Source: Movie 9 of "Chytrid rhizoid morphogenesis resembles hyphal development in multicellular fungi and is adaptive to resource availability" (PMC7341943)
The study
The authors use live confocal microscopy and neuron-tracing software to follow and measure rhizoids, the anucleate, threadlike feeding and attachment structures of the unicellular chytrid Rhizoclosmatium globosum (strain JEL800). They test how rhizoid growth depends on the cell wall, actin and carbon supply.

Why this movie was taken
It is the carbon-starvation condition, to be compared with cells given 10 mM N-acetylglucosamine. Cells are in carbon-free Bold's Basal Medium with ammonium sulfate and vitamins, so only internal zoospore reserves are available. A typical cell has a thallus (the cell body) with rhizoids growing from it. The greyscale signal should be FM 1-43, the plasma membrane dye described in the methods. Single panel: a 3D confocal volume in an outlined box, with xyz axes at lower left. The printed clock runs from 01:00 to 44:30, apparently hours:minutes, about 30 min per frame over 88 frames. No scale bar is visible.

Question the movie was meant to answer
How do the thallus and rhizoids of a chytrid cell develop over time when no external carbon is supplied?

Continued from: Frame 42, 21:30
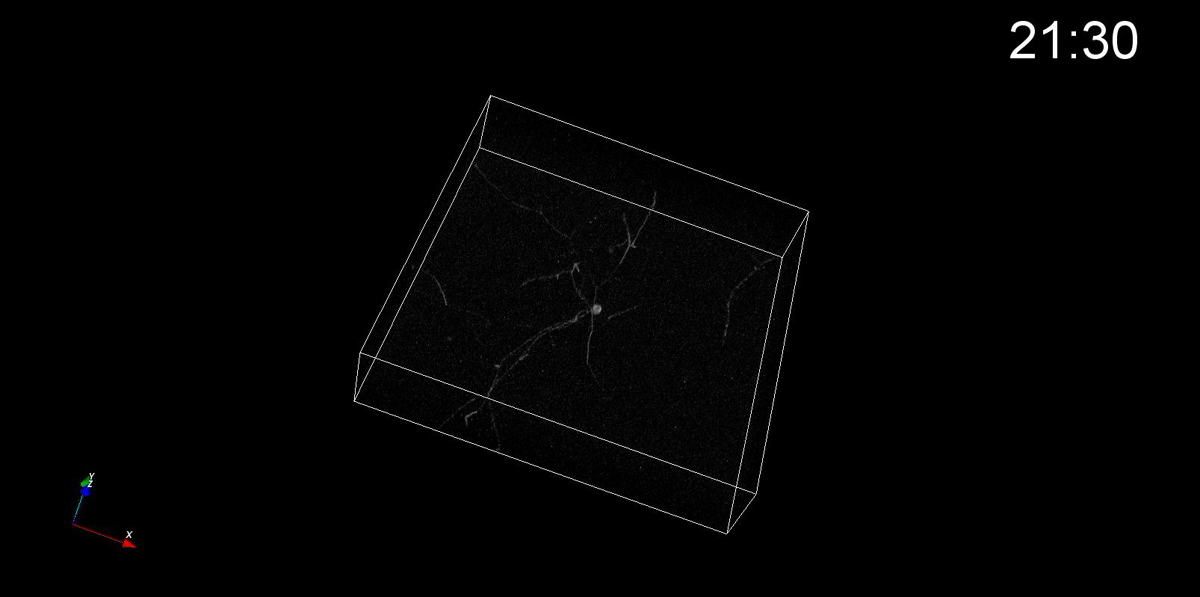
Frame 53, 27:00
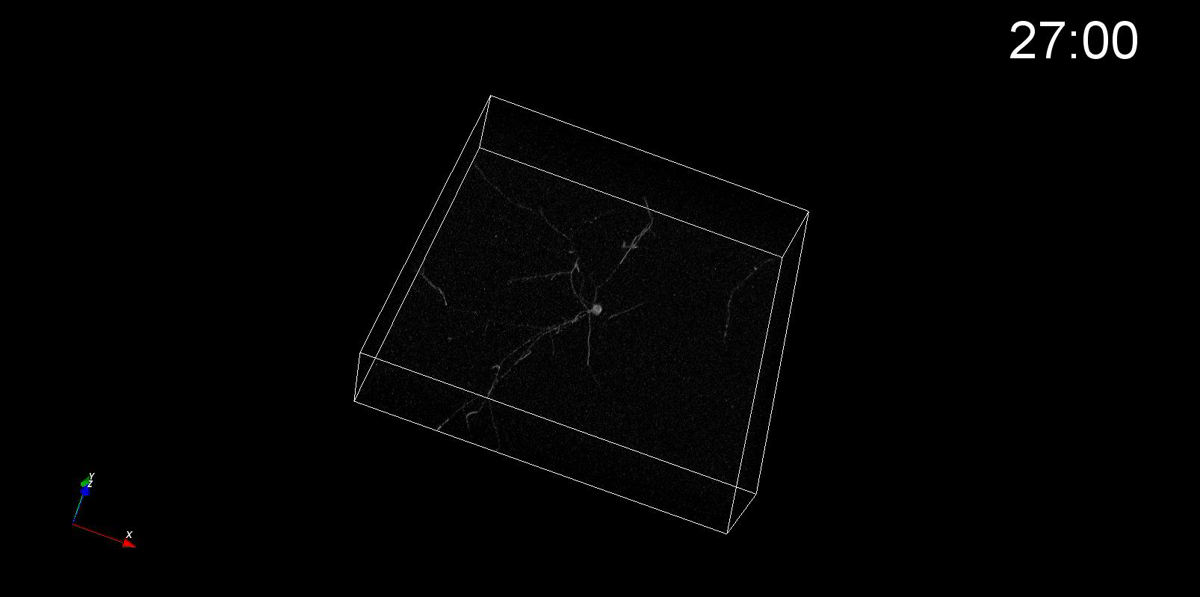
The starved cell is now largely holding the rhizoid system it has built, with little visible investment in new length. Much of the network dims until 25:00, then returns along the same courses by 27:00, so it survived and the gap was a signal loss rather than resorption. The side rhizoid near the thallus gains no reach, and its faint, angled end returns with the rest. The curled arm's strand adds about one body width by 23:30 and then holds, at most a small extension from nearly spent reserves. The longer older arm's outer branches fold together around 25:00 and spread again, so they remain flexible and probably unattached. The outer branches of the basal runs still end exactly at the volume's boundary, so growth beyond it would be unseen.

The long faint strand can again be followed past the curled arm's hook toward the longer older arm's base, as expected if it belongs to this cell.

The thallus is now about a tenth wider than at 16:00. Its peak signal has not risen, so stronger staining does not explain this; slight growth or water uptake could.

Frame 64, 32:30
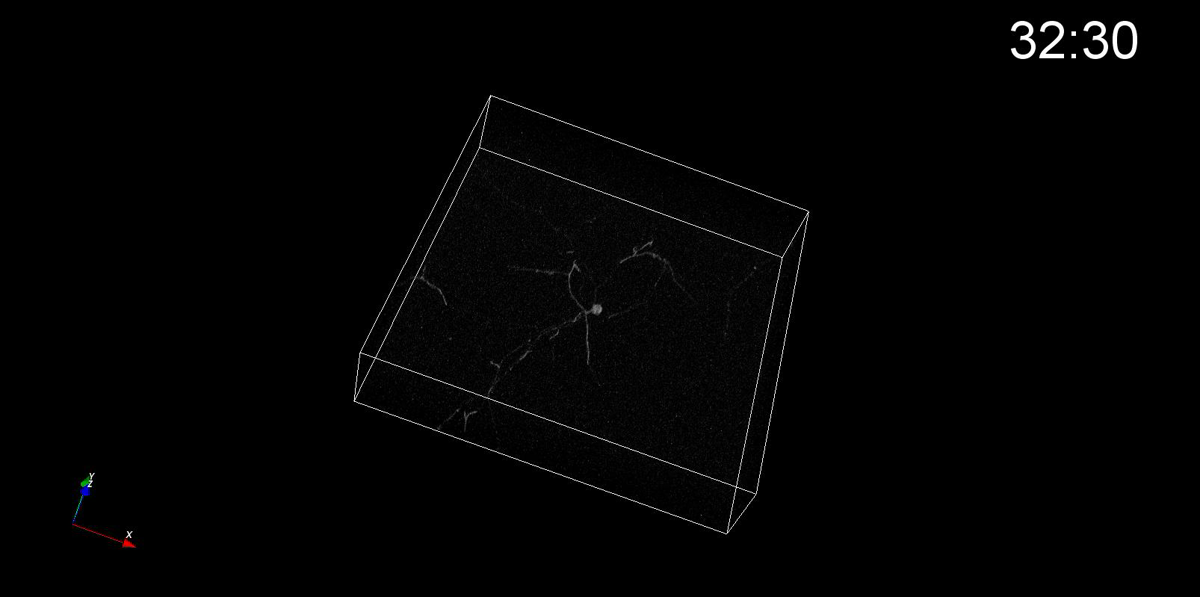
The starved cell is mostly keeping its existing rhizoids, and the main change is a movement rather than clear growth. By 28:30 the outer part of the longer older arm has folded over into an arch, and by 29:00 branches that had run together are spread apart. It broadly keeps this form to 32:30. A change this abrupt fits a flexible, unattached rhizoid being bent by fluid or slipping free of a weak contact. The traced path looks slightly longer, but unfolding could expose length that was already there.

The side rhizoid and the curled arm's strand gain no clear reach. The basal runs fade at 29:00, return along the same course at 29:30 and fade again, so dimming still does not show resorption. The thallus is very slightly wider than at 27:00, too little to separate growth from swelling. Reserves are probably now too low for much new membrane and wall.

The original process keeps its reach and position, still separated from the thallus by a clear gap. Its persistence without growth, branching or any visible connection fits a detached flagellum stuck to the surface better than a living, stalled rhizoid, though nothing here labels its contents.

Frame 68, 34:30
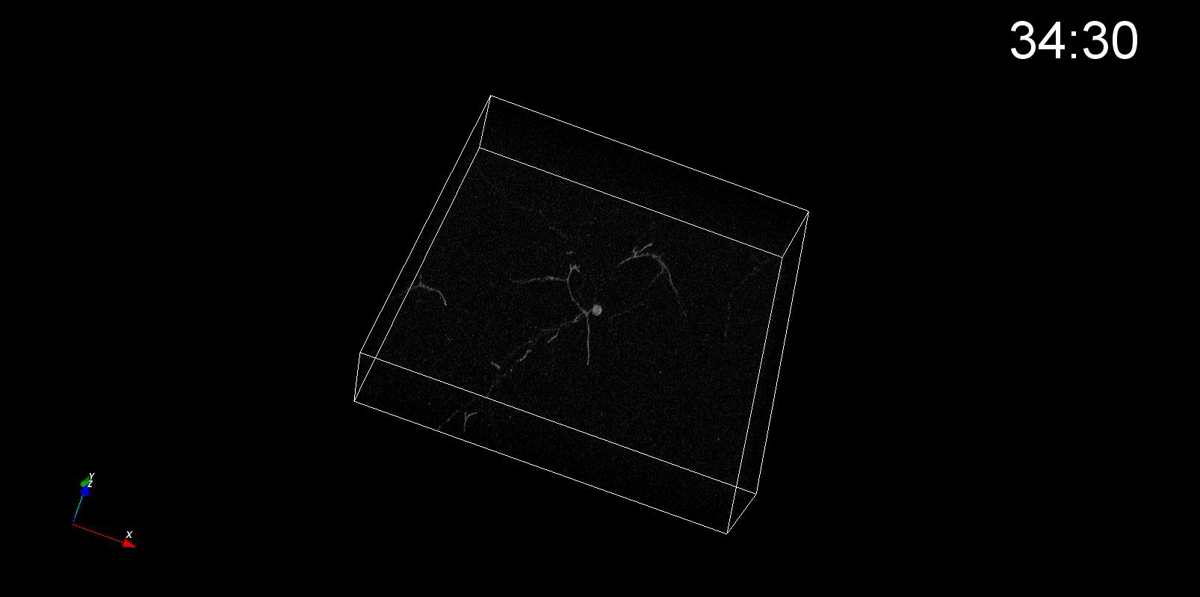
The starved cell keeps its established rhizoids, with one possible small addition at the outer limb of the arched older arm. Between 32:30 and 34:30 this limb swings steadily back toward the thallus side, and its visible tip moves on by about one body width, most of it after 33:30. Slow tip growth on the last reserves, or on membrane recycled from elsewhere in the cell, could do this. The limb also brightens, however, so better staining or a flatter position in depth could reveal length that was already there.

The curled arm's side strand turns about its branch point between 34:00 and 34:30, without gaining reach, so it remains flexible and probably unattached along its outer length. By contrast, the bright inner length of the side rhizoid near the thallus holds its course, suggesting that it is stiffer or anchored; its angled end is too dim here to say whether the tip advances. The basal runs also keep their course despite patchy signal, and the thallus does not enlarge over these two hours.

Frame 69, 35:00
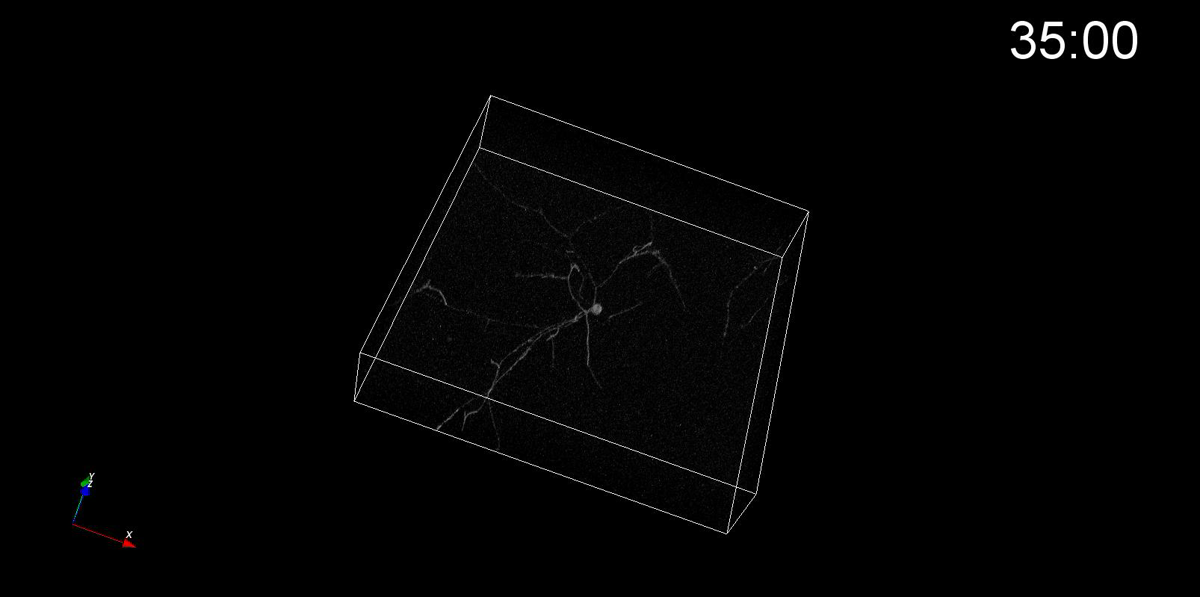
The starved cell still has a far wider rhizoid system than the recent dim views suggested. FM 1-43 signal returns across the whole network at once, with the basal runs, the longer older arm and the branched outer strands continuous again along their former courses. So many lengths could hardly regrow together in half an hour, so their membranes probably persisted through uneven staining or depth sampling.

The side rhizoid near the thallus again shows the faint, angled end, two to three body widths long, that was visible from about 20:30 to 30:00. It has been unveiled rather than newly grown, and its reach is unchanged.

The bright view also supports two links already suspected. The long faint strand passes the curled arm's hook and joins the longer older arm near the thallus, and a fine thread ties one outer strand to the basal runs. Projection leaves both uncertain, but this cell has probably explored much of the field. The thallus is now roughly a fifth wider than at 16:00, a small change beside the spread of its rhizoids.

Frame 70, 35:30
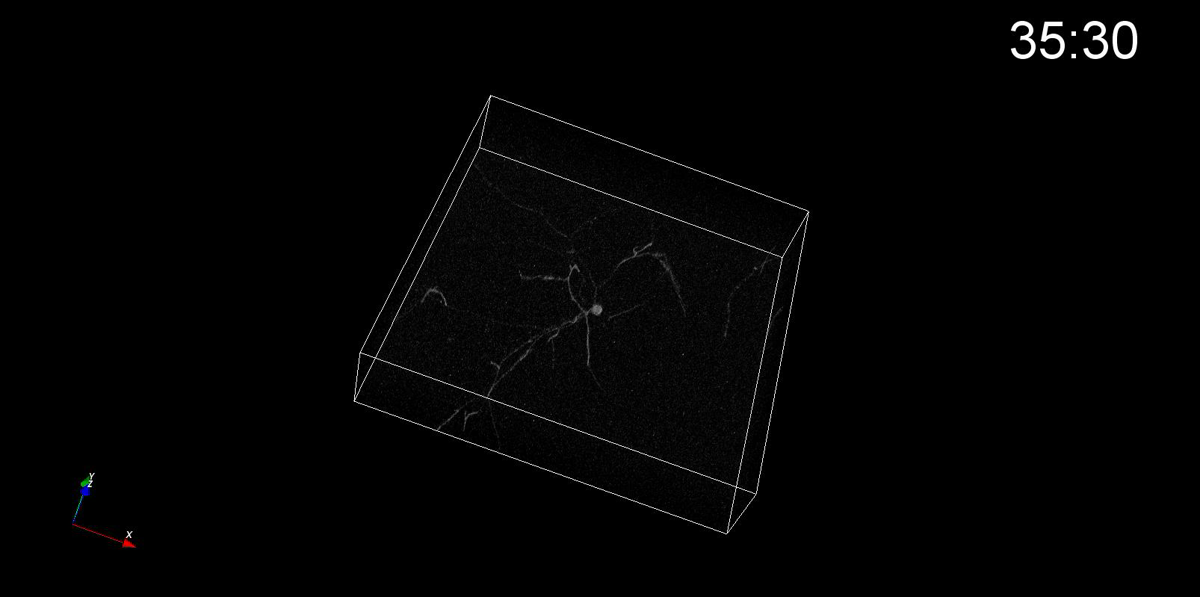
The starved cell is keeping its rhizoids with little sign of new growth, and the clearest changes are movements. The outer strand linked to the basal runs folds from an outward-running course into a tight arch. Its inner end stays where the fine thread meets it, so it is probably held there while the rest swings freely. This modestly supports the link to this cell, though the thread is now very faint. The tip of the curled arm's side strand turns sharply, and its reach shortens slightly, more likely by bending than by retraction.

The side rhizoid near the thallus still shows its angled outer length, so that piece is real, but it advances no measurable distance. The arched older arm's limb reaches about half a body width farther, too little to separate growth from straightening. Thin lengths dim again along unchanged courses, which does not indicate resorption, and the thallus stays the same size. Any remaining reserves are therefore probably going mostly to maintenance.

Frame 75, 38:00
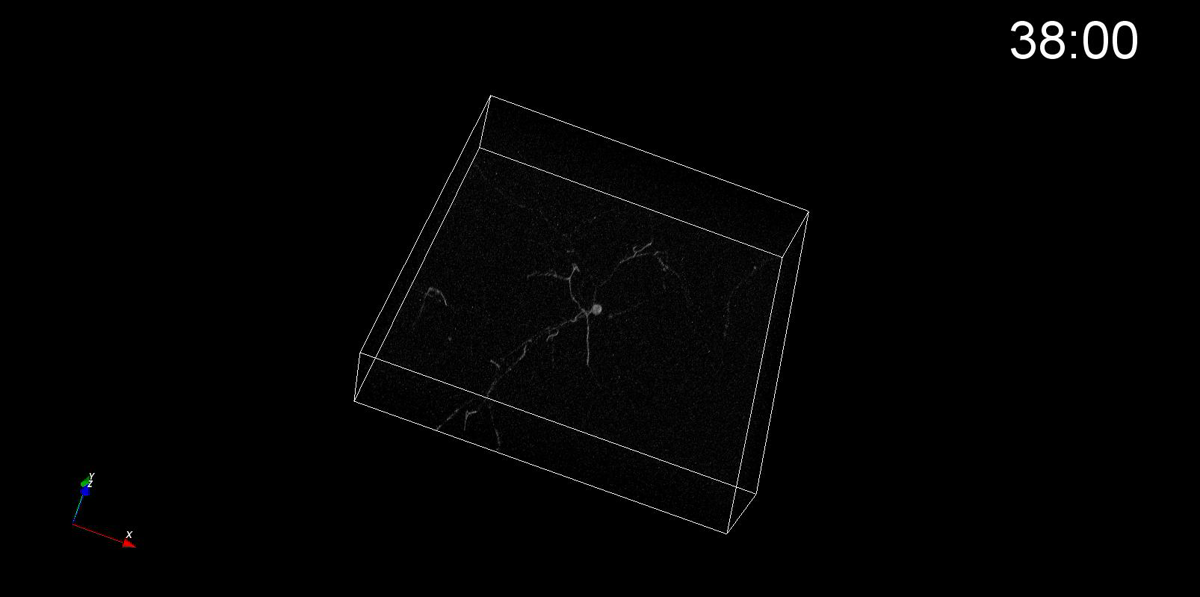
The starved cell is in a holding phase: it maintains its rhizoids without measurable growth while their loose outer parts keep moving. The outer strand linked to the basal runs swings a long limb back toward the volume's interior at 36:00, is arched again by 36:30, and has partly opened by 38:00. Its end nearest the thallus stays put throughout, strengthening the idea that it is held there and free beyond. Such a quick reversal fits passive bending better than growth and loss.

The curled arm's side strand likewise pulls in at 36:00 and regains most of that reach by 36:30, which supports bending rather than retraction.

The side rhizoid and arched limb gain no reach before their thin ends fade. That fading affects many strands together by 37:30, including the original process, so sampling or staining remains likelier than resorption. The thallus neither enlarges nor visibly releases zoospores; remaining reserves are probably too small to support either, though FM 1-43 does not measure them.

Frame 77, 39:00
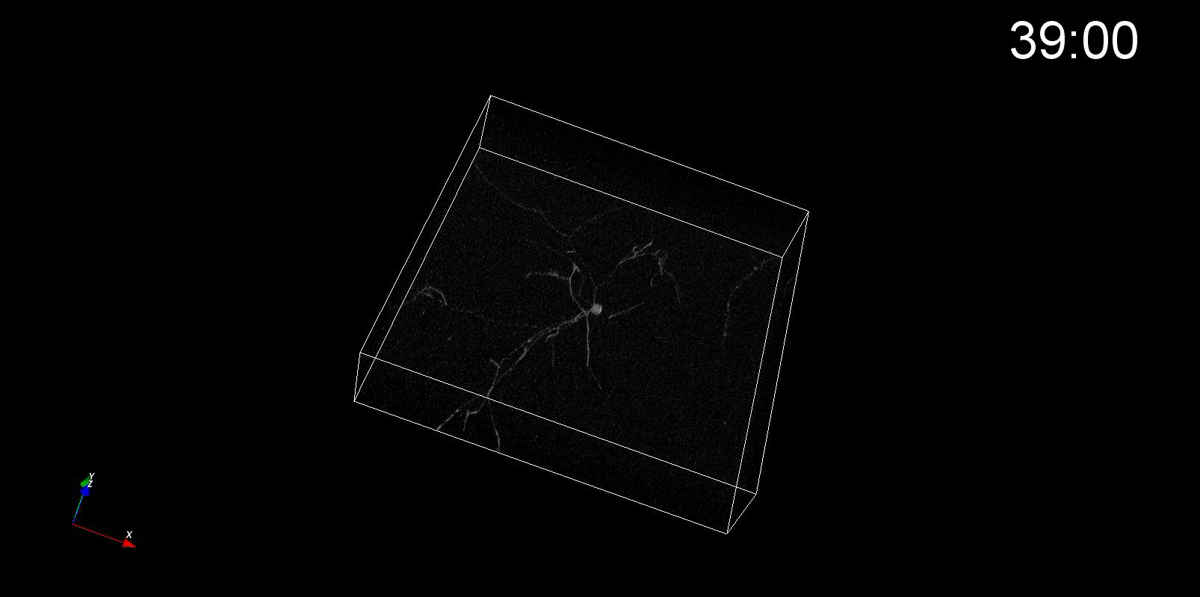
The starved cell still has its wide rhizoid system intact, and I see no measurable new growth. FM 1-43 signal recovers progressively through 39:00 in the basal runs, the original process and the finest outer strands, all along their old courses, so the fading at 38:00 was not resorption. The side rhizoid's angled end is again visible at about its earlier reach, suggesting that its tip has stopped.

The recovered signal also clarifies how far this cell has explored. The long faint strand passes the curled arm's hook toward the longer older arm's base and, farther out, divides into two diverging strands, which supports an outgrowth of this thallus, though the fork could be a crossing. The fine thread between the basal runs and outer strand reappears too. That strand's inner end stays fixed while its free limb swings outward, as expected of a tethered, flexible rhizoid. The thallus keeps its size, so remaining reserves probably go to maintenance.

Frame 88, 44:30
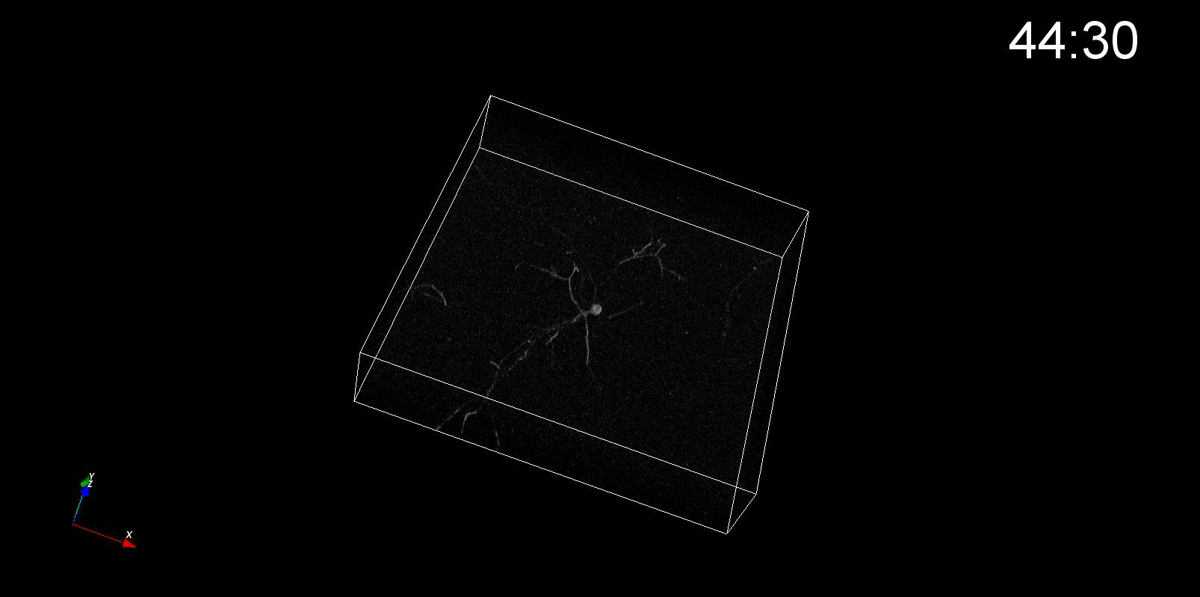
The starved cell ends the movie still holding its rhizoid system, with no sustained rhizoid growth and no visible zoospore release. The arched older arm's limb keeps its reach to 40:00, then swings outward and opens by 44:30, while the outer strand's arch flattens about an inner end that stays put. Both fit passive bending of loosely held rhizoids. The curled arm's side strand finishes perhaps one body width farther out, too little to separate growth from straightening. The thallus is stable over these last hours, though still roughly a fifth wider than at 16:00, from slow growth or water uptake.

The basal runs become patchier, and the side rhizoid's angled end and the long faint strand fade after 41:00. Earlier fading always reversed, so sampling or staining remains likeliest, but with no later frames, late membrane breakdown in starved rhizoids cannot be excluded.

The original process ends as it began, unbranched and stuck in place, now with a gap between it and the thallus.

Overall, this cell probably spent its reserves mainly on early, far-reaching rhizoids, then on maintenance. That would favour searching for food over building a body able to reproduce, though this movie alone cannot show how much starvation altered the allocation.

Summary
A chytrid zoospore settles with a fixed reserve, and each new length of rhizoid needs membrane and wall, probably delivered by vesicles to growing tips. This starved cell put most of its visible growth into rhizoids rather than its thallus. At 01:00 it was a compact body with one thin process. From 01:30 new rhizoids emerged opposite that process, and by 02:30–03:30 they were lengthening and branching. From about 05:30 the lead passed to rhizoids near the base, which reached just over 20 body widths by 08:00 and the volume's boundary by 09:30–10:30. Meanwhile one older arm folded up abruptly between 07:30 and 08:00. Later visible additions were small and local, including a side branch from 15:30 that reached about seven body widths and probably swung to a new position at 19:30. After roughly 27:00 I saw no sustained rhizoid growth, although loose outer arms kept swinging. Strands often faded and returned along the same courses, so their membranes probably persisted. The thallus became rounder and, between about 16:00 and 35:00, roughly a fifth wider; no zoospore release was visible by 44:30.

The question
Without external carbon, this cell built a wide, branched rhizoid system around a thallus that stayed small, then mostly held it. The movie answers the question partly. The sequences from 01:00 to 10:30 show the growth, 35:00 shows the fullest network, and 44:30 shows the thallus still small with no visible zoospore release. In a companion movie with the same clock (Movie 8), probably the fed cell, the thallus starts at a similar size, is nearly three times as wide by 16:00 and about ten times by 39:00, fills the field with rhizoids, and has opened among scattered zoospore-like bodies by 43:00. If that is the fed condition, carbon limits both parts of the cell, and the thallus most severely. Growth rates and total length are less certain: signal came and went, some rhizoids left the volume, and the origin of some edge strands is unclear. Reserves were not measured, so their exhaustion is my inference, and one cell per condition cannot show what is typical.

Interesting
The leading growth site changed around 05:30–08:00, when basal rhizoids overtook the older arms. The cell may redirect limited vesicle supply when tips find nothing, or tips may simply stop independently. I am fairly sure of the switch but not its cause. Labelled vesicles or actin, or a local food source beside one arm, would test this.

The first process kept roughly its initial reach from 01:00 to 44:30 without branching. As the thallus shifted by about one body width, the process stayed put, and a gap with a blunt inner end opened between them by 06:00 and widened to 10:30. The cell in Movie 8 carries a similar rod that also fails to grow or branch as its rhizoids multiply. A detached flagellum stuck to the surface is therefore more likely than a stalled rhizoid, with moderate confidence; flagella of this species are usually withdrawn but sometimes shed [PMC8887899]. Tubulin and chitin labels would distinguish these.

Basal runs held their courses while outer arms folded and swung, suggesting regional differences in attachment or wall stiffness. I am confident of the movement, less so of the mechanism. Gentle flow, together with wall staining and adhesive or non-adhesive surfaces, could separate the two.

